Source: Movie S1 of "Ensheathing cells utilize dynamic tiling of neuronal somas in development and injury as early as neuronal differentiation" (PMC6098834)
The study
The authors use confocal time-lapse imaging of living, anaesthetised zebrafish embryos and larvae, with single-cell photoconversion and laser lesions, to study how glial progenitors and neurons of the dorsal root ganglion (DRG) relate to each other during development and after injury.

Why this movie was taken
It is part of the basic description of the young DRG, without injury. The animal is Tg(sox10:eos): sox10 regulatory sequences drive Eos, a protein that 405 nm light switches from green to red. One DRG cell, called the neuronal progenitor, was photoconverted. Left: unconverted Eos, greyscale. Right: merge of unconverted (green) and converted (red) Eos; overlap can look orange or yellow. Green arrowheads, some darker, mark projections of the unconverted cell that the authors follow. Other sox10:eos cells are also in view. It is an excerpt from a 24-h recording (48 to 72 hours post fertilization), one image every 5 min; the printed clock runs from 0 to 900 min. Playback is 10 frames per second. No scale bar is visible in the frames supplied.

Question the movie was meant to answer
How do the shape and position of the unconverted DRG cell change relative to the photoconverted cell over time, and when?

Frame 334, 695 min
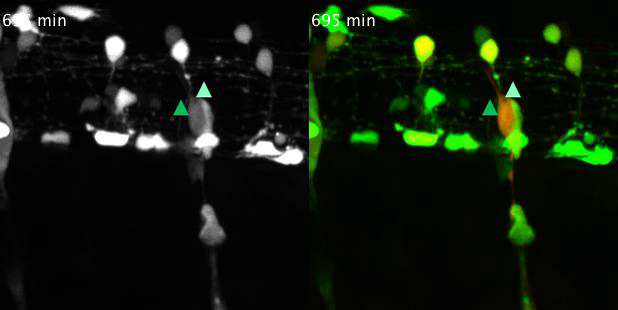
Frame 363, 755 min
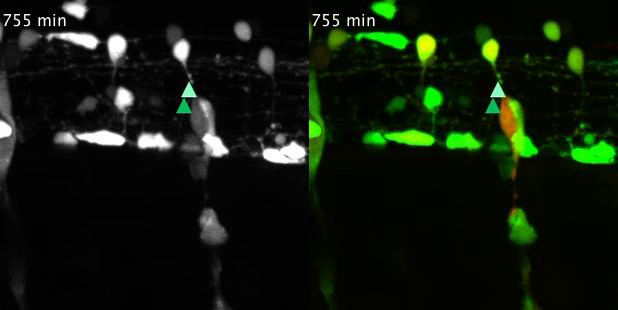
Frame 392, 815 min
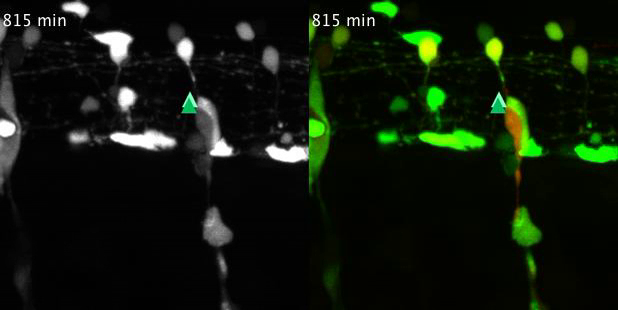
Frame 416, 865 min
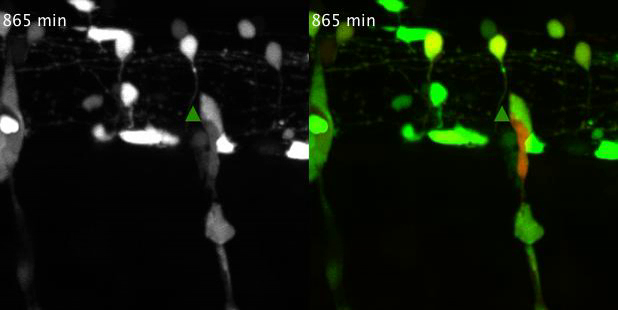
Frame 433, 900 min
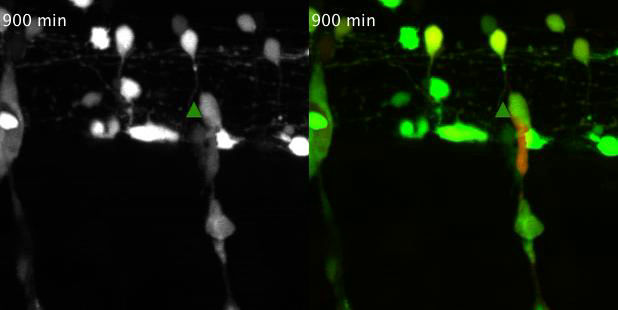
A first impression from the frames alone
The two DRG cells swap dorsoventral order, and the neuron does most of the late moving. The frames show the converted soma dorsal to the unconverted cell at 0 min and a converted column ventral to an unconverted cap at 900 min. The exchange has two phases. The unconverted cell first climbs one flank (about 500-700 min) while the progenitor holds its level. From about 755 min the progenitor's dorsal edge drops while the unconverted tip stays almost level with the dorsal spinal neuron. A simple wrapping model predicts a growing glial projection over a stationary soma. Here much of the apparent capping comes from neuronal displacement. Inference: the neuron may translocate actively, be pushed by the glial-like cell, or be pulled by its ventral process. Rotation of the pair could contribute.

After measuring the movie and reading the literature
Marked ganglion cell slides below its neighbour
In the one uninjured zebrafish sensory ganglion filmed with a colour-marked cell, that cell (labelled the future neuron by the authors) flowed down its own ventral process within about two hours, leaving its neighbour dorsal, so the neighbour's final cap position is not due to wrapping alone.

Limits first: this is one pair in one animal (1 of 1 uninjured marked pairs; 0 of 3 other movies show it, none of them a like-for-like repeat). There is no z-stack, nuclear label or neuronal reporter, so 3D order, passage of the nucleus, identity and force are untested.

The movie is offered as wrapping: a round future neuron encircled by a glial progenitor. The first reader saw that the two cells end in reversed order. The pixels agree. Until about 740 min the red cell keeps its dorsal place while the unconverted cell climbs its flank, its tip rising from y 118 to 102. The red cell creeps ventrally from about 600 min, then drops between about 750 and 870 min. Relative to a spinal neuron its centroid moves from 75.6 to 109.3 px, more than a soma diameter (26 px). About 9 px of that is tissue motion.

The manner of the move is informative. A red bead on the ventral process swells about four-fold as the dorsal lobe empties through a neck, and the share of red signal ventral to the cord's cell row rises from 7% to 75%. That looks like a cell flowing through its own process. A red dorsal process present earlier is absent by 840 min, but arrowheads hide when it was lost.

Some measurements weaken the first reader's wording. The unconverted tip is level with the landmark, but its centroid rises too; the red cell accounts for about 58% of the late separation in the image frame and 75% in the landmark frame. Total red falls about 20% from 660 to 900 min. Dorsal landmarks rise while a ventral cell does not, so some rotation is possible. 'Most of the late moving' is therefore true but modest. In S2 the order does not swap by eye, and its numbers conflict.

The paper describes wrapping and an amoeboid change, its figure stops at 400 min, and it discusses soma shifts mainly after ablation. All eight figures were opened; none shows the exchange. Fig. 7a, where an ensheathing cell was converted, has one labelled cell lying ventrally a day later. That strengthens an ordinary alternative: the marked cell may be a progenitor leaving the ganglion.

What remains new against the nearest opened paper, the source itself, is the unreported exit and order reversal in its own uninjured movie. I class it as a new case of a known kind. Several ganglia with ngn1 and nuclear labels, in 3D, would settle it.

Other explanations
(a) Rotation of the pair: for, dorsal landmarks rise about 9 px and the ventral cell does not, and the two centroids move in opposite directions; against, a dumbbell with progressive transfer through a neck. No z-stack, so not excluded as a contributor. Sole cause: about 0.1.
(b) Cytoplasm moves, nucleus stays: for, no nuclear label; against, the former soma site is filled by the unconverted cell. About 0.1.
(c) Wrapping over a stationary soma: against, red rises ventrally. Below 0.05.
(d) Bleaching, scaling or new green Eos: for, total red falls about 20%; against, ventral gain. Below 0.05.
(e) Photoconversion or mounting stress as the cause: untested; no fragmentation seen.
(f) Identity: marked cell is a glial or crest progenitor leaving the ganglion. For: ventral exit, loss of dorsal process, and Fig. 7a, where an outlined converted cell lies separately on the ventral side a day after one ensheathing cell was converted. Against: authors' label. About 0.45; compatible with the translocation itself.

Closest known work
Nearest opened: PMC6098834 (source). Same: dorsal or ventral soma shifts, and amoeboid change. Left as new: in its own uninjured movie the marked cell leaves through its ventral process and the order reverses.
PMC3438120 (opened by keyword): crest migration into the DRG ends before neurogenesis and resident progenitors give later neurons; the passages seen do not describe a marked cell leaving.
PMC6362287 (opened by keyword): DRG neurites that fail to become the axon retract to the soma; same retraction, no soma exit.
PMC5333849 (abstract only): sox10 and fate choice.
Memory lead, not found and not read: ventral migration of zebrafish DRG neurons that become sympathetic neurons. It is not counted as a test.

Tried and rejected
Largest-red-object tracking jumped when the cell became two lobes; replaced by red-excess measures (9, 21). Tip measure contaminated by arrowheads (21); repeated masked (22, 41). Dorsal-process box partly occluded (31); repeated with masking fraction (39). S2 control: two red-position measures disagreed in direction (32, 41), so no number from S2 is used. My earlier statement that the late cap is 'largely' due to the red cell leaving was narrowed after a check.

